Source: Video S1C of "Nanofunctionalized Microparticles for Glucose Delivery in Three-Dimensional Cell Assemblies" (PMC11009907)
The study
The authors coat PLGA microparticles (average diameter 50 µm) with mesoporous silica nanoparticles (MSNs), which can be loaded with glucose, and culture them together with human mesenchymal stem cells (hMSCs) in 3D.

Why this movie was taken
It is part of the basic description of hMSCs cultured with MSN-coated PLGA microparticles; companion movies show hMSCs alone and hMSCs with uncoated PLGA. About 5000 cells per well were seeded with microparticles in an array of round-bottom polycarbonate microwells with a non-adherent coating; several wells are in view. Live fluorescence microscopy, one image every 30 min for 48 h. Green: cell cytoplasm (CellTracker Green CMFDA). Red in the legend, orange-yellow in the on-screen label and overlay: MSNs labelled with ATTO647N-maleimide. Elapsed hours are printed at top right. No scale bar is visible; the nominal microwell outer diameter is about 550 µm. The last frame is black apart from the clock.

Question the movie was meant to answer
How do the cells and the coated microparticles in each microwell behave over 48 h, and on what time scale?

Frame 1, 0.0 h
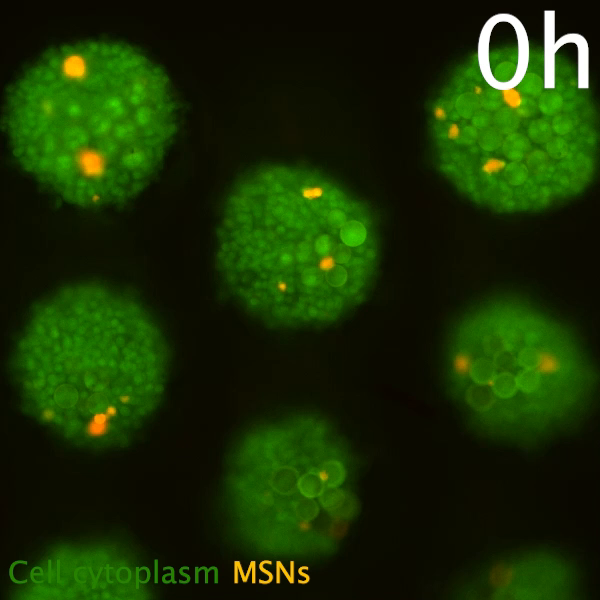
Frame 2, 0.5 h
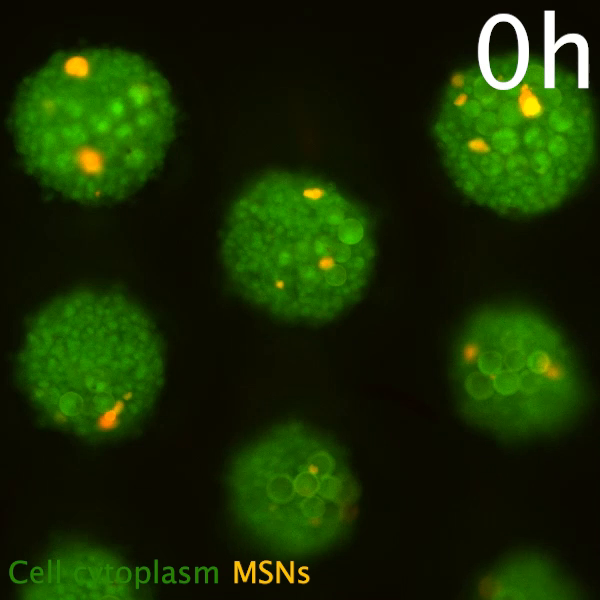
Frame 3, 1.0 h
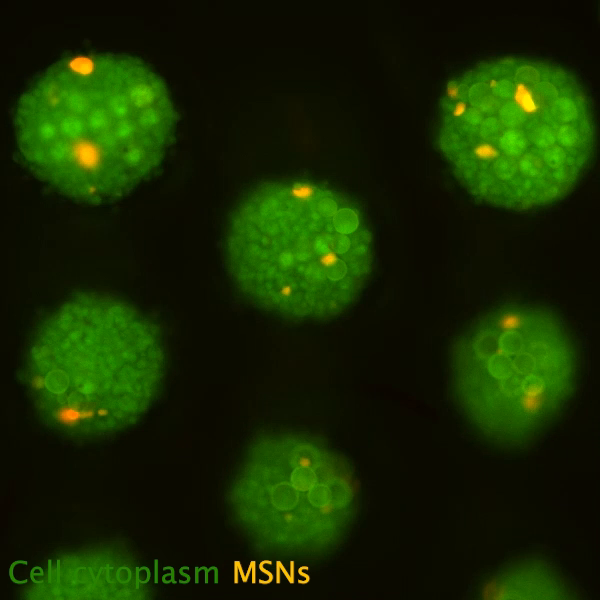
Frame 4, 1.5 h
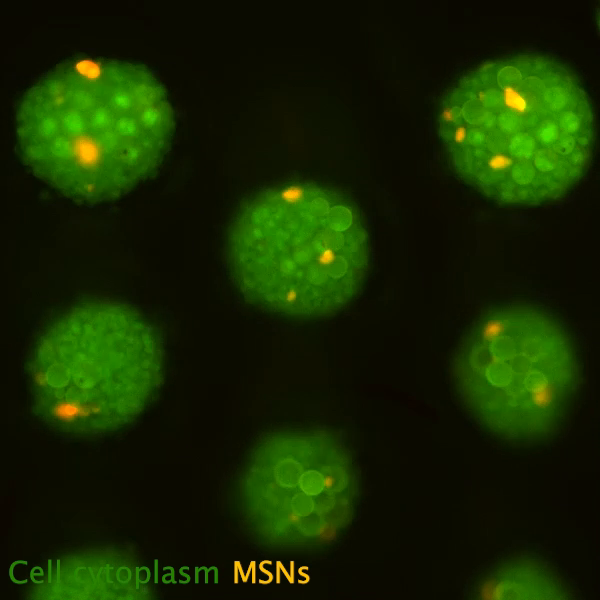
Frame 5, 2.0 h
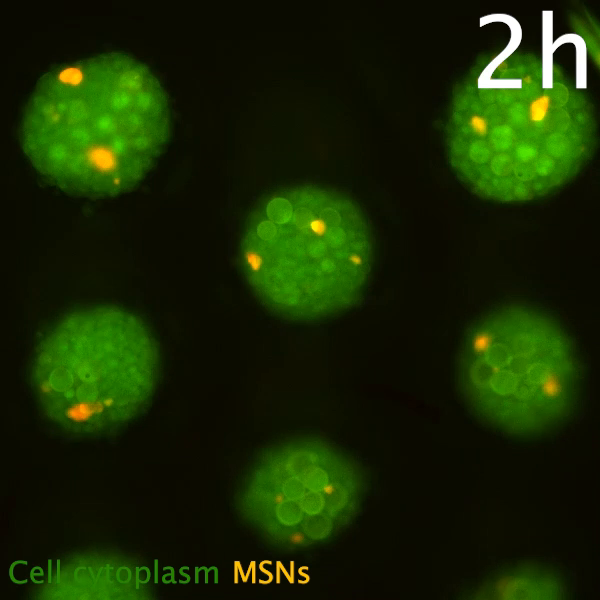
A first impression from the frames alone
Joint cell-particle microtissues turn and roll as whole bodies in independent episodes that fade with time. Frames: MSN patches and neighbouring PLGA spheres keep their spacing while each mass swings. The central mass turns about 90° between 1.5 and 2.0 h, and the right one swings back and forth near 22 h. Turns average about 25° per half-hour early and only a few degrees by the end, and neighbouring wells turn in different directions. The notes record the same fading turning in companion movies without particles or coating. The background does not mention it. Inference: shifting balance during compaction, local flow, or coordinated surface-cell traction could drive it, and growing matrix or wall adhesion could stop it. Coherent rotation of confined cell groups is known in other systems, but there it is usually persistent. This turning starts, stops and reverses, which fits a passive or intermittent drive better.

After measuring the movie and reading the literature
Stem-cell clumps turn back and forth, then slow
In all 18 measured clumps of human stem cells in tiny non-stick wells, with or without added particles, the whole body turned independently of its neighbours with frequent reversals, and 17 of the 18 turned less on the second day than in the first 12 hours; what drives it is untested.

What moves the clumps is untested: these movies hold no fixed, myosin-inhibited or tracer-bead control. What is seen is firm. Loose clumps of human mesenchymal stem cells in non-stick, round-bottomed microwells turn as whole bodies. I measured 18 microtissues, six in each of three movies, over 48 h, and all turn.

Texture registration gives a clear turn for nearly every half-hour step; single steps sum to the two-step turn in at least 98% of cases, and inner and outer regions agree. The outline, measured separately, turns by the same angle. The central mass does turn 90° between 1.5 and 2.0 h. The right mass reverses repeatedly, most strongly at about 23-26 h rather than 22 h. Some rolling out of the image plane also occurs and was not measured.

In the main movie the mean turn is 27° per half hour in the first 3 h and 4.7° in the last 12 h. Seventeen of 18 wells turn less on the second day than in the first 12 h; one bare-PLGA well turns slightly more. The decline is not smooth everywhere: the cells-only movie starts low and rises before falling, and the right mass of the main movie stays active to 36 h. Falling image quality does not explain the decline, because matching improves late. Cells alone behave similarly, so particles and coating are not required.

Wells show no shared direction or strength beyond shuffled data, and successive turns agree in sign in only 49-57% of cases. Main has a weak one-step memory and the bare-PLGA movie spreads faster than a random walk, so short runs exist, but not the persistent rotation modelled for confined epithelial sheets.

The likeliest drive, at about 60%, is local and cellular: contraction, rearrangement and pushing against a slippery wall, with re-seating as shape changes. Turns go with the body's own displacement but not with its rate of shrinkage, so the compaction idea is only partly supported. Jolts are disfavoured by the lack of synchrony, although one of three movies shows a weak link with field shifts. Flow peculiar to each well stays open. Thermal motion gives about 1° per step (size inferred), too little early but close to the late median.

The source text I read, Figure 4 and the supplement text do not mention turning. Rotating cell groups are known; this reversing, declining form in stem-cell aggregates was not found in a limited search. In practice, whole-body turning must be removed before tracking cells or particles in such aggregates. The decisive test is blebbistatin and fixed controls with beads at 1-min intervals.

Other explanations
1. Tracking, focus or bleaching artefact, <2%. FOR: green fades. AGAINST: closure, outline and annuli agree; matching improves late.
2. Stage or plate jolts, ~12%. FOR: field offsets near frames 85-87 in all three movies; in other2 field shift correlates with turning (rho 0.24, p=0.02). AGAINST: main and other1 0.13 and 0.12, n.s.; frames 85-87 are not among the six most synchronous steps of any movie; no synchrony within or between movies. The 96° turn of one well at frame 79-80 left most neighbours nearly still. Jolts on differently balanced bodies are not excluded.
3. Medium flow, ~10%. FOR: would turn a loose body. AGAINST: no shared sign or strength between wells. Flow peculiar to each well is untested.
4. Passive gravity rebalancing as shape changes, as sole cause, ~15%. FOR: link with displacement and |radius change|. AGAINST: repeated reversals; similar means without particles in 0-12 h, 20.6/18.2/17.1°. Overlaps with the best explanation because cells change the shape.
5. Thermal turning: about 1° per step, too small early, possible part of the late residue.
6. Persistent collective rotation, <3%. AGAINST: sign agreement 57/49/49%; net turn usually far below path. Main's weak lag-1 memory and other2's steeper-than-linear spread allow short runs.

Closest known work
Nearest opened: PMC4686989 (passages), a model of coherent angular motion in confined epithelial sheets that also cites rotating mammary acini. Same: a cell group turns coherently. Differs: persistent rotation of a confined sheet, not a loose aggregate. Left as new: reversing, unsynchronised, fading whole-body turning of hMSC aggregates in non-adherent microwells.
PMC3277511 (Tanner 2012, cited there): not in the open collection, so untested.
PMC9943890: abstract only; rotation of adherent 2D T84 colonies.
PMC12859480: opened passages; corrects displacement and rotation of wells or matrices, not turning of single bodies.
PMC6023212: opened passages; aggregation in agarose microwells; search for rotat/spin/turning found no spheroid turning.
PMC7787963: opened passages; fibroblast aggregation on low-attachment plates; no turning found.
PMC7892880: opened passages; directional migration of stromal spheroids on collagen I; no rotation found.
Ten keyword searches of open papers cannot exclude an earlier report.

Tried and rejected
First registration script gave no output and was rewritten. Shrinkage rate as step-by-step driver: no relation. Plate shifts as trigger: n.s. in two movies, weak (0.24, p=0.02) in other2. Synchrony: none beyond shuffle limits. Particle dependence: similar means. Persistent or handed rotation: not supported; mean signed turn per block -4.6 to +6.1°. Strict random walk: not kept, because of main's weak lag-1 and lag-3 terms and other2's steeper spread. Discrete episodes: excess kurtosis only 1.2-1.6 within blocks, so they are less distinct than first described. Marker-texture correlation of 0.21 in the central well reflects likely wrapping of an undirected line at ±90°; 99% agree within 10°.

